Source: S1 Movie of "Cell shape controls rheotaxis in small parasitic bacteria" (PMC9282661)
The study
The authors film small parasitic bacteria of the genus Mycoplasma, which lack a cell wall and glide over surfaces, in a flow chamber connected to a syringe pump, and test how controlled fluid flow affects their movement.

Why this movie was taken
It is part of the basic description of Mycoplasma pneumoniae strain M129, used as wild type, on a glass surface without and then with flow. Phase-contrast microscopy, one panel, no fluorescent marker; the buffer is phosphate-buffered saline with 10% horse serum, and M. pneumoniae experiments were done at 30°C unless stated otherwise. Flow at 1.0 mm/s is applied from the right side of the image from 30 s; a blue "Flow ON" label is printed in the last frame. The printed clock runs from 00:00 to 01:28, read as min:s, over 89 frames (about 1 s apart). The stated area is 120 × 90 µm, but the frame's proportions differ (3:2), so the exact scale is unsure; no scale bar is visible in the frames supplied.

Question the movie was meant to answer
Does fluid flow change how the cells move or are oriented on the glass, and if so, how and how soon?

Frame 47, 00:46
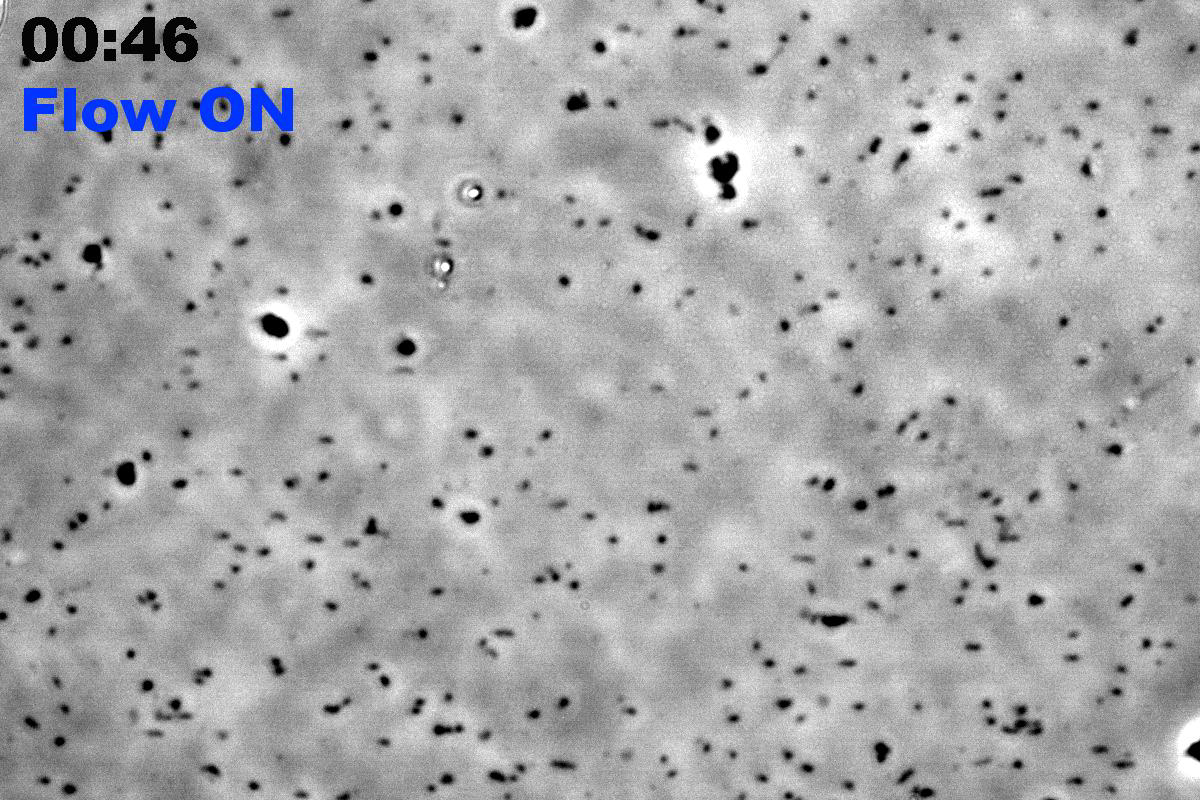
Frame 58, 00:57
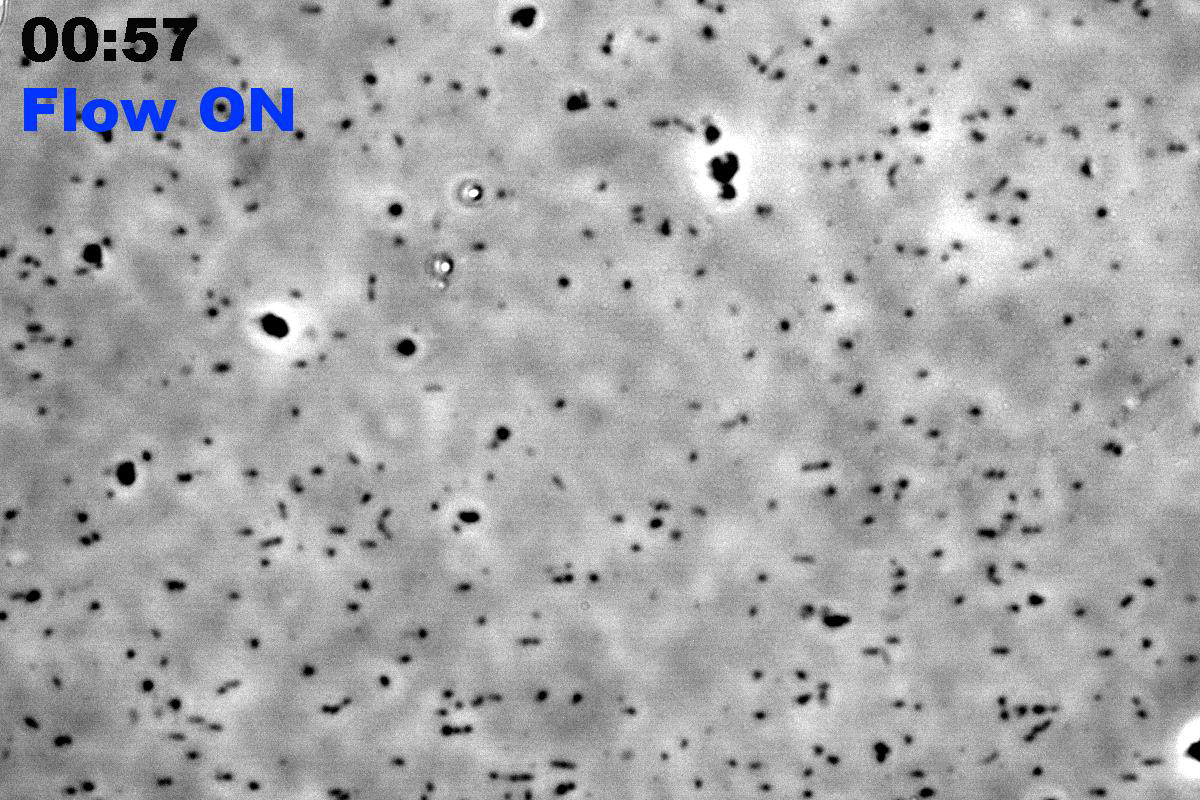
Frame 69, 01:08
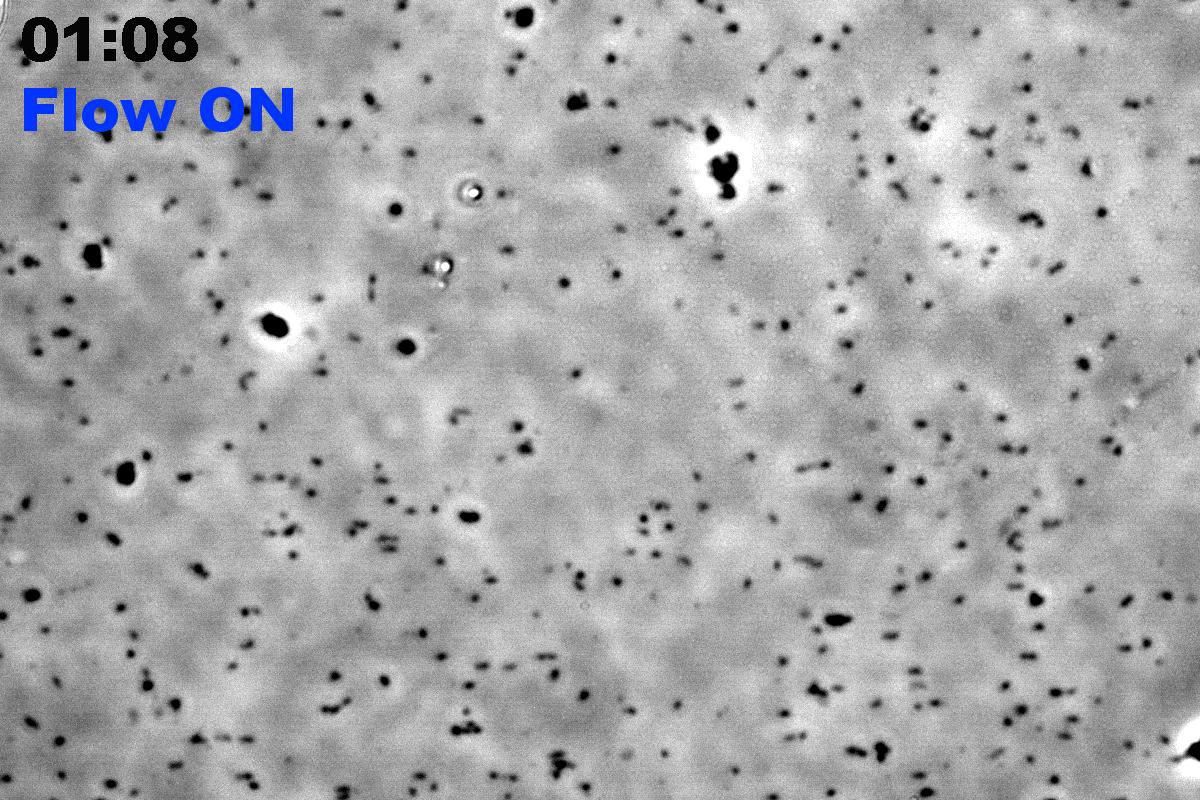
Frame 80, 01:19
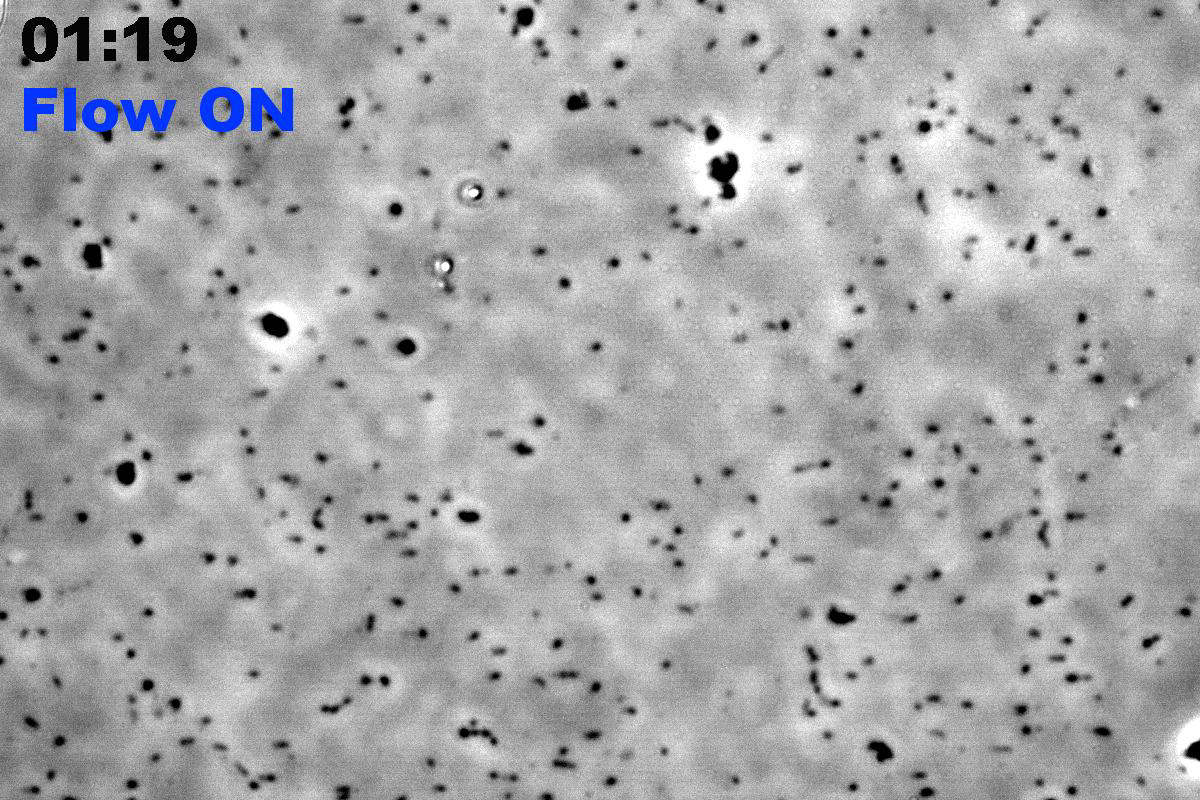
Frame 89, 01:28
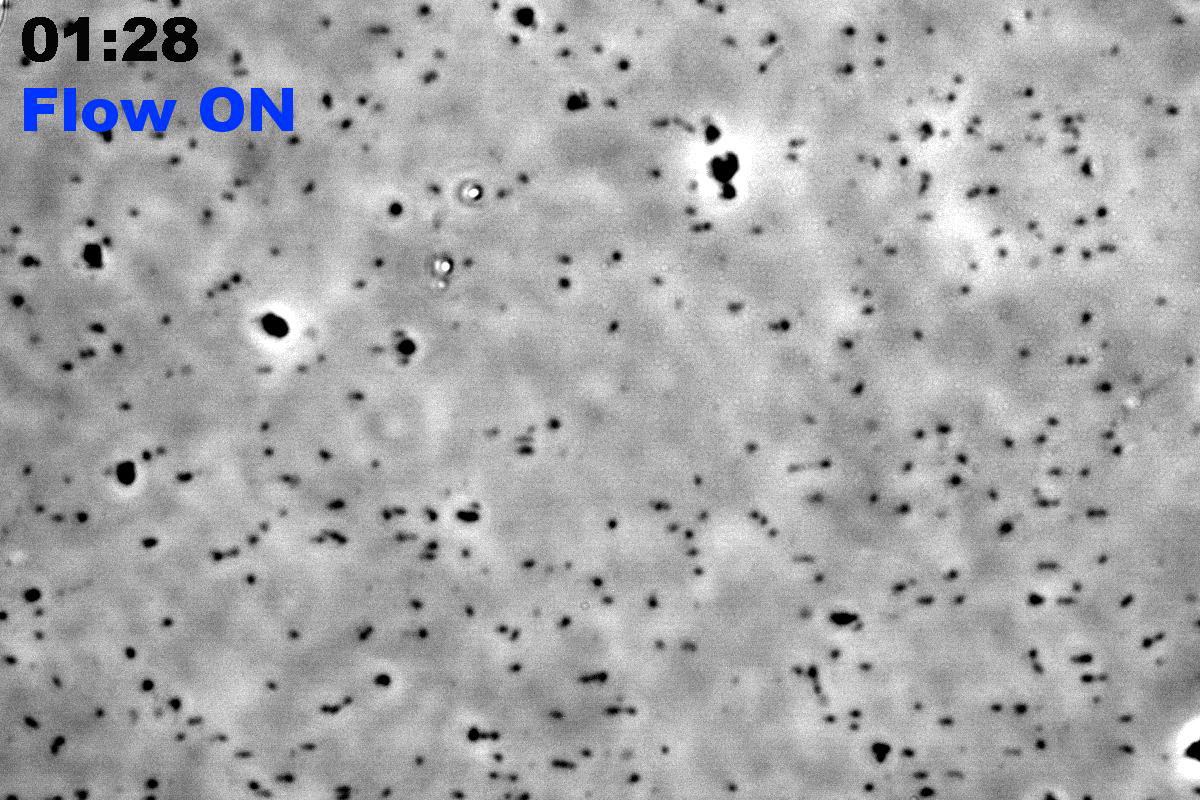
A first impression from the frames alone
One cell holds a steady course far off the flow line for about 40 s while a nearby cell runs almost straight upstream. Frames: judged by eye on the contact sheets, the dark cell moves up and to the right on a nearly straight course, roughly 55-60° off the upstream direction. It covers about 12 µm at about 0.3 µm/s, if the stated width holds. A nearby cell covers a similar distance almost exactly upstream. Simple weathervaning should keep turning the oblique cell toward zero angle. Inference: a built-in turning bias may balance a weak drag torque on a short body, giving each cell its own stable offset angle. A local surface track or a short, end-on body with little lever arm are alternatives. My notes treated such cells as merely loosely aligned.

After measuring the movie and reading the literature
Gliding mycoplasmas keep personal angles against flow
In one movie, gliding mycoplasmas pushed by fluid flow often held a steady slanted course upstream, and in 50 of 69 clearly curving cells the slant was to the side that the cell had already been curving toward before the flow began.

Not testable here: a flow step or flow-off on the same cell, and the torque itself. The simplest balance model also misses in number (below). The claim is therefore a correlation, with a proposed cause.

The first reader saw one Mycoplasma pneumoniae cell hold a course far off the flow line while a neighbour ran upstream. Both tracks are real and unbroken over 89 frames. From 00:47 to 01:28 the oblique cell travels 58° off upstream, about 12.5 µm at 0.3 µm/s, wavering between 42° and 78°; the neighbour travels at -7°. It is not alone: of 86 straight movers among 122, 15 run 40-80° off axis, and the mean offset does not shrink with time. Deviations within a cell fade in 6-8 s while differences between cells last.

The reader guessed that a turning bias balances weak drag, and proposed comparing offset with curvature before flow. In 50 of 69 clearly turning cells, the offset lies on the side of the earlier turning. Rho is 0.61 in 69 oriented cells and 0.50 in all 91. It holds after removing onset heading and for 37 cells on the opposite side at onset. A pseudo-onset before flow gives nothing. Neighbours do not share offsets, and length does not predict them.

Evidence against: 19 of 69 cells have the wrong sign. Full-length tracks without angle selection give 0.32, p=0.051. Thirteen strictly isolated cells give 0.22. Strain FH is not significant (n=27); the methylcellulose movie agrees (0.46, n=38) but only with relaxed tracking settings. A shared torque balance needs a restoring turn near 44°/s, while 13.5 and 5.3°/s were measured. Noisy turn rates may explain part of this.

Under flow the body axis lies closer to the flow line than the path does (slope 0.41, 143 cells), unlike before flow. This would fit a leading organelle steering sideways with a trailing body, but the organelle is not visible and bodies are near the optical limit.

The source paper plots oblique tracks (Figs 1B, 2A) but calls motion straight with no bias, 0° on average, without linking angle to earlier curvature. Shear torque against chirality is published for sperm as a population effect (PMC4031982). What is left as new is the per-cell link in a gliding mycoplasma: a new case of a known kind.

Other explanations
A. Slow or incomplete alignment. Against: mean |heading| flat across halves, onset heading uncorrelated with offset (0.10, p=0.40), relaxation 4-11 s. For: with 11 s, 16% of the old heading remains after 20 s, and the flagged cell itself moved from 64° to 51°. About 8%.

B. Surface tracks or local flow direction. Against: neighbours' offsets do not agree (normalised products -0.04 within 60 px, n=35 pairs; 0.11 at 60-120 px, n=85). Would not predict a link to earlier curvature. About 5% for the link; may add scatter.

C. Short or end-on body with little lever arm. The flagged cell is rounder than the comparison (1.25 vs 1.57), but elongation and length do not predict |offset| (-0.04, p=0.73; -0.07, p=0.55, n=69). Darkness (-0.27, p=0.02) and post-flow speed (0.36, p=0.003) do, so some dependence on cell state is present. Bodies are near the optical limit. About 8% as main cause.

D. Tracking swaps or selection. Link survives 8 px (0.63, n=61) and 10 px (0.50, n=41) isolation and a step cap (0.59, n=51), but not 12 px (0.22, n=13). About 5%.

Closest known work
Nearest opened: PMC4031982 (passages), human and bull sperm. Shear torque turning the cell upstream is counteracted by torque from flagellar chirality, giving diagonal upstream motion. Same balance idea. Differs: swimming flagellates, a population effect, and no circular paths at zero shear. Left as new: in a surface-glued gliding bacterium, cells of both handedness in one population, with the side of the course partly predicted cell by cell from pre-flow curvature.

PMC9282661 (source, opened): see above.

Abstracts only, not opened: PMC7351478 (chirality-induced bacterial drift in bulk shear), PMC6668461 (oscillatory E. coli rheotaxis), PMC12393216 (Thermus upstream twitching).

Lead from memory, not found by search and not tested: bimodal sperm rheotaxis linked to individual beat asymmetry, which would narrow the novelty further. Mycoplasma searches gave nothing on this.

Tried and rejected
Length and elongation as predictors of offset: no relation. Neighbour agreement: none. Onset heading: no relation. Pre-flow pseudo-onset: null in S1, S3 (-0.06, n=58) and S2 (0.01, n=18). Quantitative torque balance from one shared restoring rate: numbers disagree (44 needed vs 13.5 and 5.3°/s measured). First cross-movie settings left 2-8 cells; rerun with longer lag and lower speed cut. Full-length tracks only: 0.47, p=0.007, n=31 selected; 0.32, p=0.051, n=38 unselected. M. mobile: too few tracks. Angle against flow speed within one strain: not possible, the faster movie without methylcellulose is another strain.

